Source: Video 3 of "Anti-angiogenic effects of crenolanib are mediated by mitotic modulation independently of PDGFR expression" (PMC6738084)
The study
The authors test what crenolanib, a kinase inhibitor designed against PDGF receptors, does to human endothelial cells, tumour cells and fibroblasts. One assay cultures endothelial cells (HUVEC) and primary human pericytes, separately or together, in Matrigel, with crenolanib (5 µM) or DMSO.

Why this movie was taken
It belongs to the single-cell-type cultures accompanying the co-culture assay. The text assigns Videos 3 and 4 to pericytes without HUVEC; this one is probably the DMSO control, judging by order only, as no label is printed. Red is a cell-tracker dye marking pericytes (the results say red; the methods and supplementary legend say green, but the frames are red only). It marks cells, not an activity. Single panel, live confocal imaging, for up to 10 h. The legend says one frame per hour, which does not fit 96 frames; about 6 min per frame would fit 10 h. No scale bar or clock.

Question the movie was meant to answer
How do pericytes cultured without endothelial cells move and arrange themselves in Matrigel over time?

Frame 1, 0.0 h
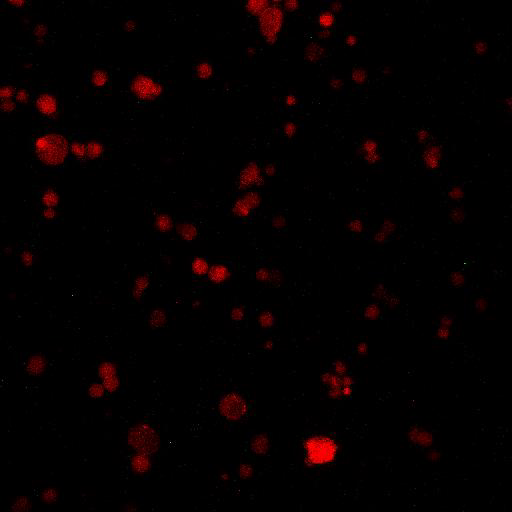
Pericytes are the contractile mural cells that wrap capillaries. Endothelial cells secrete PDGF-BB, among other signals, which recruits pericytes through PDGFRβ, the receptor family crenolanib was designed to block; in other work PDGF-BB also drives pericytes to invade 3D collagen (PMC11219904). Here the pericytes have no endothelial partners, so the culture asks what they do with only each other, the medium and Matrigel, a laminin- and collagen IV-rich basement-membrane gel. Cells in such a gel normally grip it through integrins, push out actin-driven protrusions, pull with actomyosin and, on meeting, can adhere through cadherins. If this is the DMSO control, as its order suggests, it shows that behaviour without the drug.

At the start nearly all the pericytes are still rounded and unpolarised, as expected of cells recently detached from a dish and not yet anchored. The clear exception is a body at the upper edge that tapers to a blunt tip, either a short process or a small cell stuck to it. Cells are scattered as singles, pairs and small clumps, including a tight group of about six or seven; these contacts probably date from seeding, and one frame cannot show whether they are adhesive. Sizes vary widely, and the largest round bodies could be big or swollen cells or compact aggregates. The tracker reports dye load and depth in the gel, so fainter cells are not necessarily less healthy. No network exists yet.

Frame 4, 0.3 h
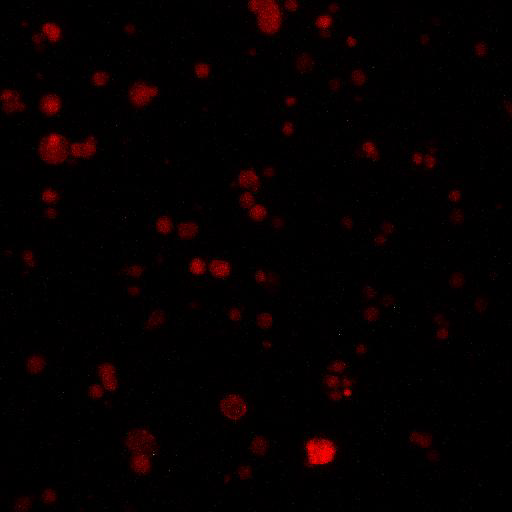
The pericytes are already mobile, but they have not spread or polarised. Nearly all stay rounded, with no resolvable protrusions, and the main change is in how neighbours are arranged. In the central group, two touching cells swing around each other and then separate into distinct bodies, and another pair nearby comes apart. At one edge, three separate cells draw into a compact clump. The contacts from seeding are therefore changeable: some are too weak to hold cells together, while others form or tighten.

One cell enters the field and travels more than two cell diameters, steadily inward, while its neighbours barely move. That argues against drift of the whole gel. It could be crawling with protrusions too thin or too faintly dyed to see, or being carried through a loose pocket of gel. The bright body on the large round cell also shifts across it, suggesting rotation or a smaller cell moving over it. No network has formed.

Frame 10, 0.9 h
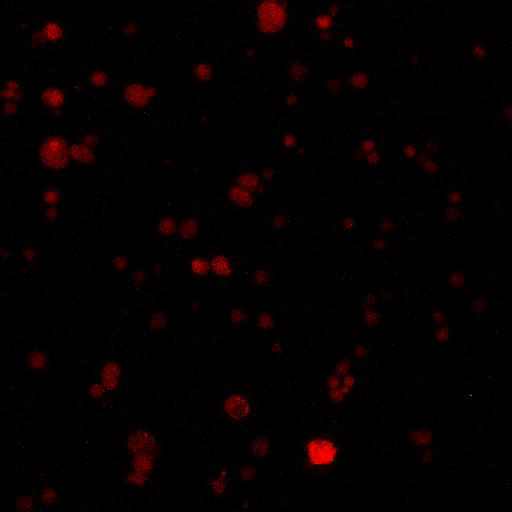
The pericytes keep exchanging partners without yet spreading or building a network, so most contacts are still reversible. In the central group, the two cells that had separated swing round each other, overlap, then settle together against their larger neighbour as a compact cluster. The edge clump that had tightened has loosened again, and the pair beside the large round body stretches out and resolves into separate bodies.

Recruitment also occurs: at about 0.5 h a cell enters from the nearby edge and by 0.8 h it has reached a touching pair, making a short chain of three. One such arrival cannot tell attraction from chance encounter.

Cells that pivot while staying in contact probably adhere weakly and pull with cortical actomyosin, though loose gel could also let them roll. One body near the edge now looks drawn out, but a small neighbour lay there earlier, so this may be two overlapping cells rather than a first protrusion.

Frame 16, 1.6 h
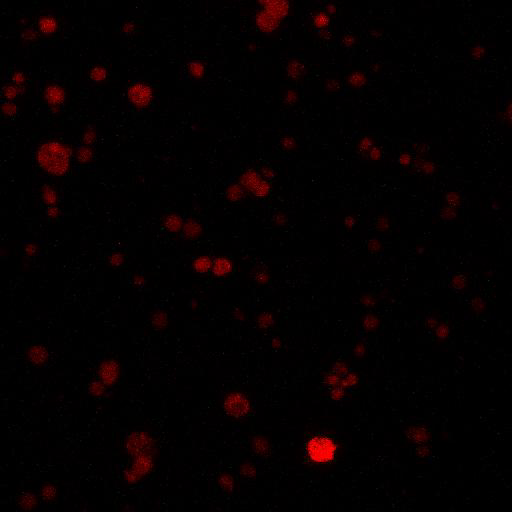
The pericytes are still exchanging partners rather than spreading, but some contacts are now tightening into compact bodies. A small cell attached to a larger one in the upper part of the field is drawn in over about half an hour, until the two share a single round outline. Beside the large round body, one cell bridges the gap, then merges with its outline, leaving its former partner behind. Such rounding suggests adhesion and cortical tension pulling cells together, though a cell slipping behind another would look the same.

Other groupings loosen. The central cluster resolves into three cells, of which two press together while the third moves to the side, and the edge clump opens into distinct cells. The large body at the upper edge becomes clearly two-lobed, so at least some of the largest bodies are probably aggregates rather than giant cells.

The drawn-out body noted earlier is round again, so it was not a lasting protrusion. No network has formed.

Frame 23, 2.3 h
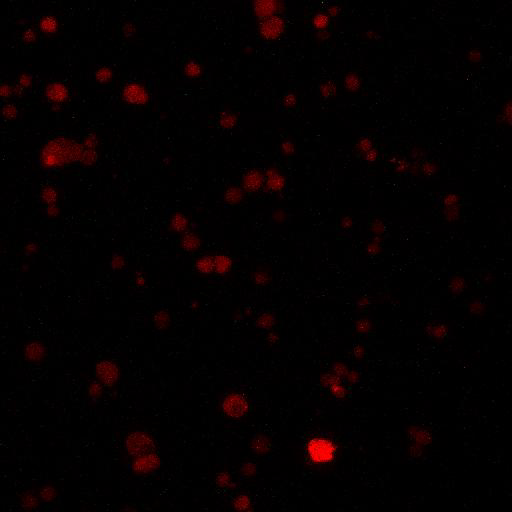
The largest round pericyte body makes a contact, but whether by spreading or by releasing a cell is unclear. It stays compact until the end of the interval, then extends broadly within about 0.1 h to reach the pair beside it. This could be an actin-driven lobe, or the earlier absorbed cell sliding out again.

One pericyte leaves its position in the upper field and travels about five diameters, slowing near the end and staying round throughout. Such speed seems high for adhesive crawling, so amoeboid movement or passive carriage through loose gel is plausible.

Contacts still turn over. In the central cluster the pressed cells part, and one joins the small neighbour instead. A nearby pair pivots while staying close. The upper-edge body divides into two distinct rounded units, strengthening the aggregate interpretation.

One small cell in the loose chain on the far side breaks into dim fragments, suggesting blebbing or death, though the tracker cannot distinguish these. No network has formed.

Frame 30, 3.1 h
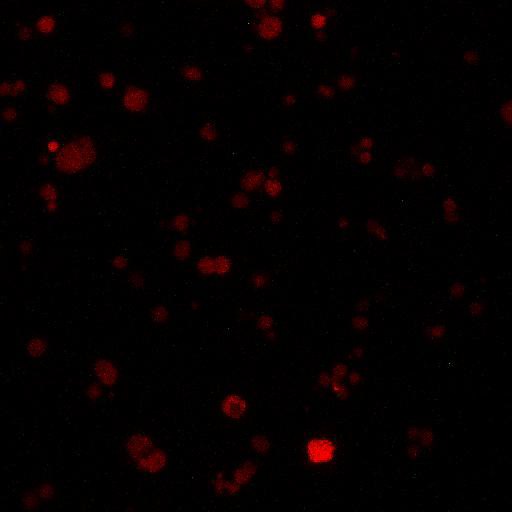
The largest pericyte body takes in its neighbours and sheds another cell. The broad lobe of the last interval does not pinch off. Instead the body shifts toward the pair until they share one outline, then shortens into a compact oval. By about 2.6 h that outline covers roughly a third more area than the body did alone, about what the two neighbours would add. That argues against a cell sliding out and fits adhesion followed by actomyosin-driven rounding, though overlap in depth is possible. The bright body lags at its trailing edge, protrudes by about 2.7 h and then separates, so it was probably a distinct small cell riding on it.

Recruitment is also clear near the lower edge. A bright cell enters there at 2.3 h, lies against two dimmer residents within about 0.1 h, and by 2.7 h they form a short chain of about four bodies, so the newcomer was probably more than one cell. The chain persists. One upper-edge unit resolves into two cells, again indicating aggregates.

The fragmenting cell of the far chain looks compact once more near 2.5 h, then becomes dim and diffuse by 2.7 h. Most of the local dye remains, which argues against outright lysis, but blebbing, slow death or loss of focus all remain open. One isolated large cell shows a clearer dye-poor centre, perhaps a vacuole or nucleus. No network has formed.

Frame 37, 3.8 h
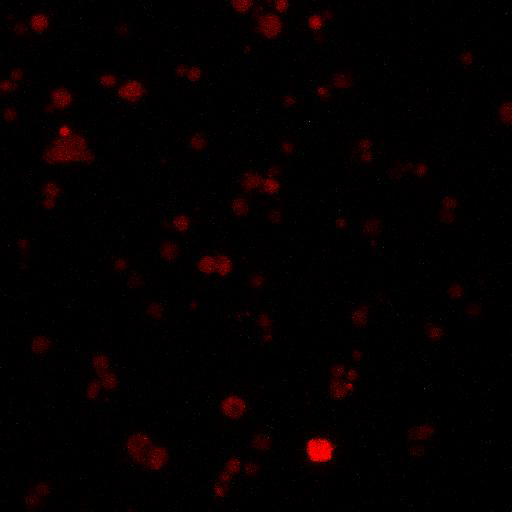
The largest pericyte body makes its clearest departure yet from rounding. It stays oval until about 3.3 h, then flattens along one side and draws out corners, becoming roughly triangular by 3.6 h and staying so. Straight edges between corners suggest tension between anchored points, perhaps integrin grips on Matrigel, though cells rearranging within an aggregate could produce the same outline.

The small bright cell shed earlier was not lost: it returns to the body, overlaps it at about 3.4–3.6 h and emerges roughly a quarter turn away, at the apex of the triangle, still touching. It probably crawls over its partner or is carried by its rotation. A small bright cell in the lower clump similarly shifts around its neighbours.

Elsewhere, compact bodies open up. One large oval near the lower side elongates and resolves into two cells, making a bent chain of three. Two touching cells lay there at the start of the movie, so this is best read as an aggregate loosening. Another body splits in the short chain near the edge, where division cannot be excluded without a nuclear marker. No network has formed.

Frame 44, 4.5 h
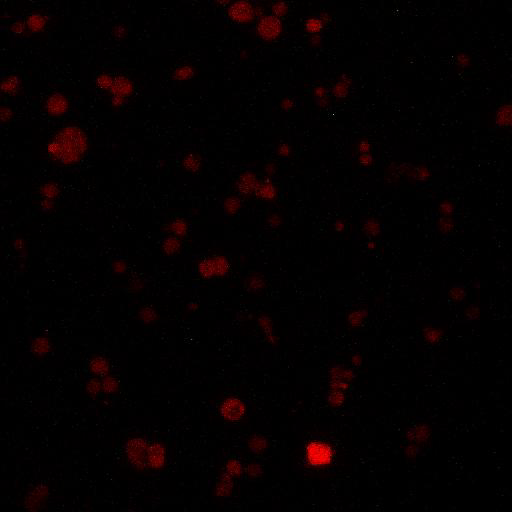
The largest pericyte body gives up its spread shape and rounds again, so its triangular form was transient. It is still angular at about 4.0 h, the last corner pulls in over the next 0.2 h, and it is nearly circular from 4.2–4.3 h. If those corners were integrin anchors, they released quickly, and cortical actomyosin tension then reasserted the round shape. Rearrangement within an aggregate remains possible. The small bright cell meanwhile slides about a quarter turn around the rim without detaching, again by crawling or rotation.

Partner exchange continues. An oval body nearby elongates, lets out a small cell by 4.0 h and then touches another neighbour, making a three-cell cluster. A pair beyond it closes into one oval outline, and two separate cells further into the field draw together until they touch. The bent chain of three near the lower side folds into a compact triangle, as expected if contacts shorten under tension.

One dim pair now resembles a single tapered body, possibly a first elongated cell or simply overlap. No network has formed.

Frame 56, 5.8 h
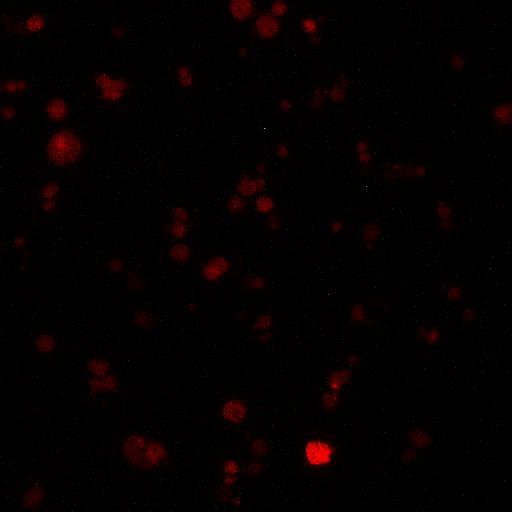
Recruitment and loss of partners continue together, so the pericytes are reshuffling contacts rather than building a network. The clearest case is a lone round cell that travels about three diameters, almost straight to a touching pair, while nearby cells barely shift. It meets the pair by about 5.4 h, slows and presses against the nearer cell, making a column of three. The farther cell then begins to pull away. The slowing suggests that contact restrains movement, but attraction remains unproven.

On the largest body, the small bright cell slides along the rim, protrudes most at about 4.9 h, then moves over the body's face by 5.8 h. Crawling, engulfment into an aggregate or rotation could each explain this. The body briefly elongates and becomes angular, then rounds again, so tension still overcomes spreading.

In the central cluster, one cell detaches and rounds up. The tapered body noted earlier resolves into a round cell with a small neighbour, favouring overlap over true elongation.

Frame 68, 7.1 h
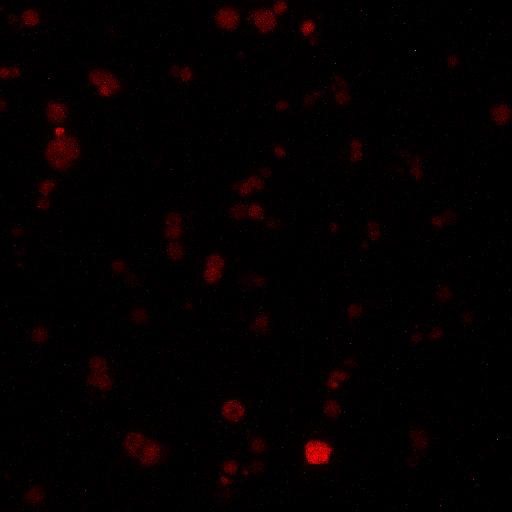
The small bright pericyte on the largest body leaves its face and becomes a link to the next cell. It emerges on the neighbour's side by about 6.0 h, nearly separates at 6.2 h, reattaches, and by 7.1 h sits between the two. It has kept its own outline and brightness throughout, which argues against engulfment; crawling or rotation of its partner remains possible. Meanwhile the large body widens, becomes angular around 6.4 h and largely rounds again, so spreading still does not hold.

Other contacts tighten and loosen together. In the central cluster, two separated cells close until they touch, and the two-lobed group in the upper field draws into one oval. An oval pair beyond them pivots upright without parting, while a touching pair on the far side splits into two bodies. The lower clump releases a round cell toward the brightest body, with a gap open by about 6.6 h. One large isolated cell shows its dye-poor centre most sharply at 6.2–6.6 h and less so by 7.1 h; this could be a vacuole or nucleus passing through focus. No lasting elongation or network has appeared.

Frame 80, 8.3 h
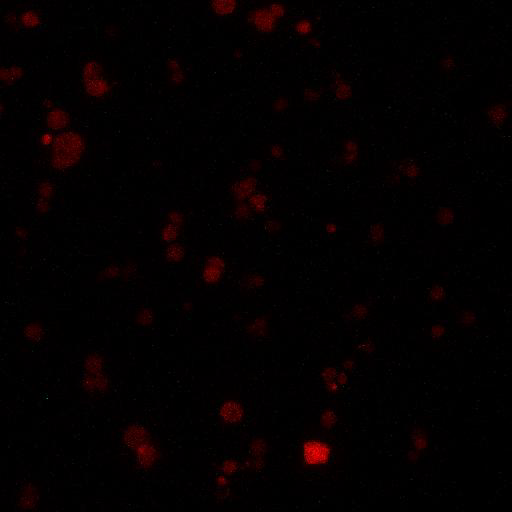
The small bright pericyte does not keep its place as a link, so even this bridging contact is temporary. It shifts sideways by 7.3 h, overlaps the largest body's rim at 7.5 h, crosses its upper face until about 7.9 h, then emerges on the outer flank. Its unchanged outline again favours a separate cell crawling over, or carried by, its partner. The large body turns angular at 7.3–7.5 h, rounds by 7.7 h, then becomes oval, so tension again defeats spreading.

A longer trip takes place on the far side. The dimmer cell of the pair that split there moves away and covers about four of its own diameters, mostly between 7.8 and 8.2 h, slowing as it nears the end of the lower clump. Either crawling or carriage through loose gel would fit, and one arrival does not show attraction.

In the central cluster, two neighbouring pairs close the gap between them by about 8 h, making a more compact group, as expected if adhesion is followed by contraction. Meanwhile the upper-field oval reopens into two lobes, so its tightening was reversible, and a smaller pair nearby pivots upright without parting.

The isolated cell's dye-poor centre fills in by 7.7 h, making movement relative to the focal plane more likely than a newly formed vacuole. No network has formed.

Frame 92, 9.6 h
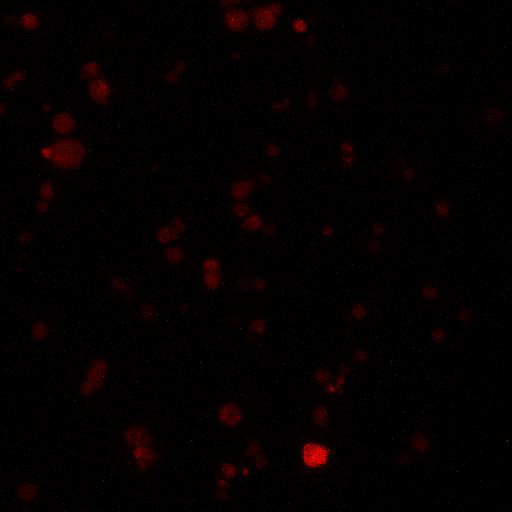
The pericytes end much as they began, rounded and trading contacts. The central cluster loosens without dispersing: it opens into a curved chain by 8.7 h, straightens into a column around 9.2–9.4 h, then bends again. The compaction seen earlier was therefore reversible, with weak contacts acting like hinges. The far-side traveller settles at the end of the lower clump, which now trails a short line of separate round cells. The upper two-lobed group and an oval below the central cluster each resolve into two round cells, more likely loosening aggregates than division. Conversely, a large body comes in from the upper edge and settles against its neighbour.

The small bright cell stands clear of the largest body at 8.5 h, crosses its rim and face at 8.9–9.2 h, then emerges again. Meanwhile the round neighbour it once linked to lies directly against the body from about 8.6 h, until a gap shows again near the end. By 9.6 h the large body tapers toward the small bright cell, perhaps pulled through an adhesive contact, though a protrusion or overlap is possible.

Without endothelial cells, these pericytes stay mobile but form no lasting network here. Whether missing endothelial cues or poor gel anchorage explains this, the movie alone cannot tell.

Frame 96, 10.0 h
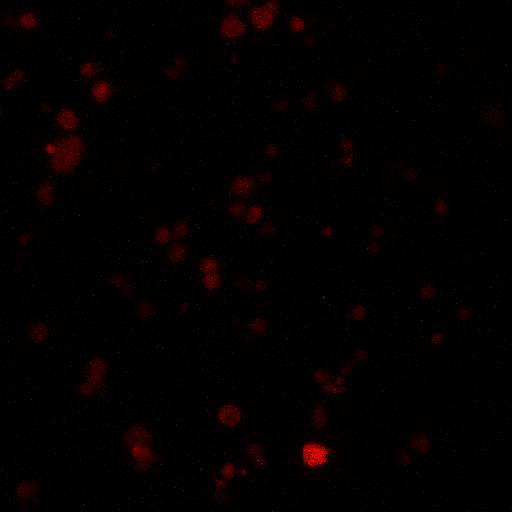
The pericytes finish the recording still rounded and still swapping contacts. The largest body loses its taper toward the small bright cell by about 9.8 h, then becomes a tilted oval while that cell shifts up its flank, still touching. The taper was therefore a brief deformation, perhaps a pull through the contact that relaxed under cortical tension, rather than a lasting protrusion.

In the touching pair above, the lower cell shows a small bulge at 9.7–9.8 h that is gone by 9.9 h, when the two cells also stand apart. A retracting bleb or short protrusion would fit, as would a small cell slipping behind it. The pair below the largest body does the reverse, closing into one oval, while the central chain folds toward a triangle.

The isolated cell's centre is only faintly dimmer than its rim, far less marked than earlier, so its dye-poor core has not clearly returned. No network has formed by 10 h.

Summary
Pericytes normally wrap capillaries, recruited by endothelial PDGF-BB. Alone in Matrigel, they seem to behave as weakly anchored, contractile cells that adhere, round up and release. They begin at 0 h almost all rounded, as singles, pairs and clumps. From 0.3 h neighbours pivot, part and regroup. Some contacts tighten into one outline by 1.6 h, probably through adhesion and cortical tension, although overlap in depth could mimic this. Most cells jiggle locally, but a few round ones travel several diameters: around 2.0–2.3 h, again before 5.4 h, when one joins a pair, and at about 7.8–8.2 h, when one reaches the lower clump. The largest body, possibly an aggregate, takes in its neighbours by 3.1 h, growing by about a third in area, becomes triangular at 3.6–3.8 h, then rounds again by about 4.3 h, so its spreading is transient. A small bright cell stays with it, changing sides repeatedly through 10 h. The central cluster compacts by about 8 h, then opens into a chain. At 10 h the cells are still mostly rounded, with no network.

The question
The movie answers this partly. Without endothelial cells, these pericytes stay mobile, mainly rearranging locally: a typical cell strays only about a third of its diameter in 1.7 h. They form changeable pairs, chains and clumps, with no lasting elongation or connected network. The 0.0, 1.6, 3.8, 7.1 and 10.0 h frames show this: clusters change membership and shape, while the field stays scattered. The triangular body at 3.8 h is the clearest exception, and it does not last.

The paper's other movies sharpen the reading. In the companion pericyte-only culture (Video 4, by order the crenolanib one), several cells put out thin processes and become spindle-shaped within 1–2 h. So lacking endothelial cells does not by itself force pericytes to stay round; gel, cell condition or treatment must matter too. In the co-cultures (Videos 5 and 6) pericytes gather on endothelial cords. Because the DMSO and crenolanib labels are only presumed from order, and each condition is a single field, no drug effect can be concluded.

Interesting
First, the small bright cell changes position around the largest body (3.8, 7.1 and 10.0 h) yet keeps its outline. It may crawl over its partner or ride on its rotation. I am fairly sure they are separate bodies, but not of the mechanism. Surface beads, membrane labels and z-stacks would distinguish these.

Second, some round cells travel far and fairly straight without visible protrusions. This could be amoeboid migration or carriage through loose gel. I am confident of the displacement but unsure of the cause. Embedded beads, an F-actin reporter and ROCK or myosin inhibition would help.

Third, part of the slow movement over 10 h is shared. Tracked cells shift on average the same way, those on the far side most, by about one diameter, while the brightest body near the lower edge barely moves. A smooth regional drift or strain of the gel fits about a third of the variation in displacement, and once the common shift is removed there is no clear convergence toward the centre. Settling, swelling or shear of the gel could cause this as well as pericyte traction. Bead-based traction mapping, with and without blebbistatin and in cell-free gel, would test it.

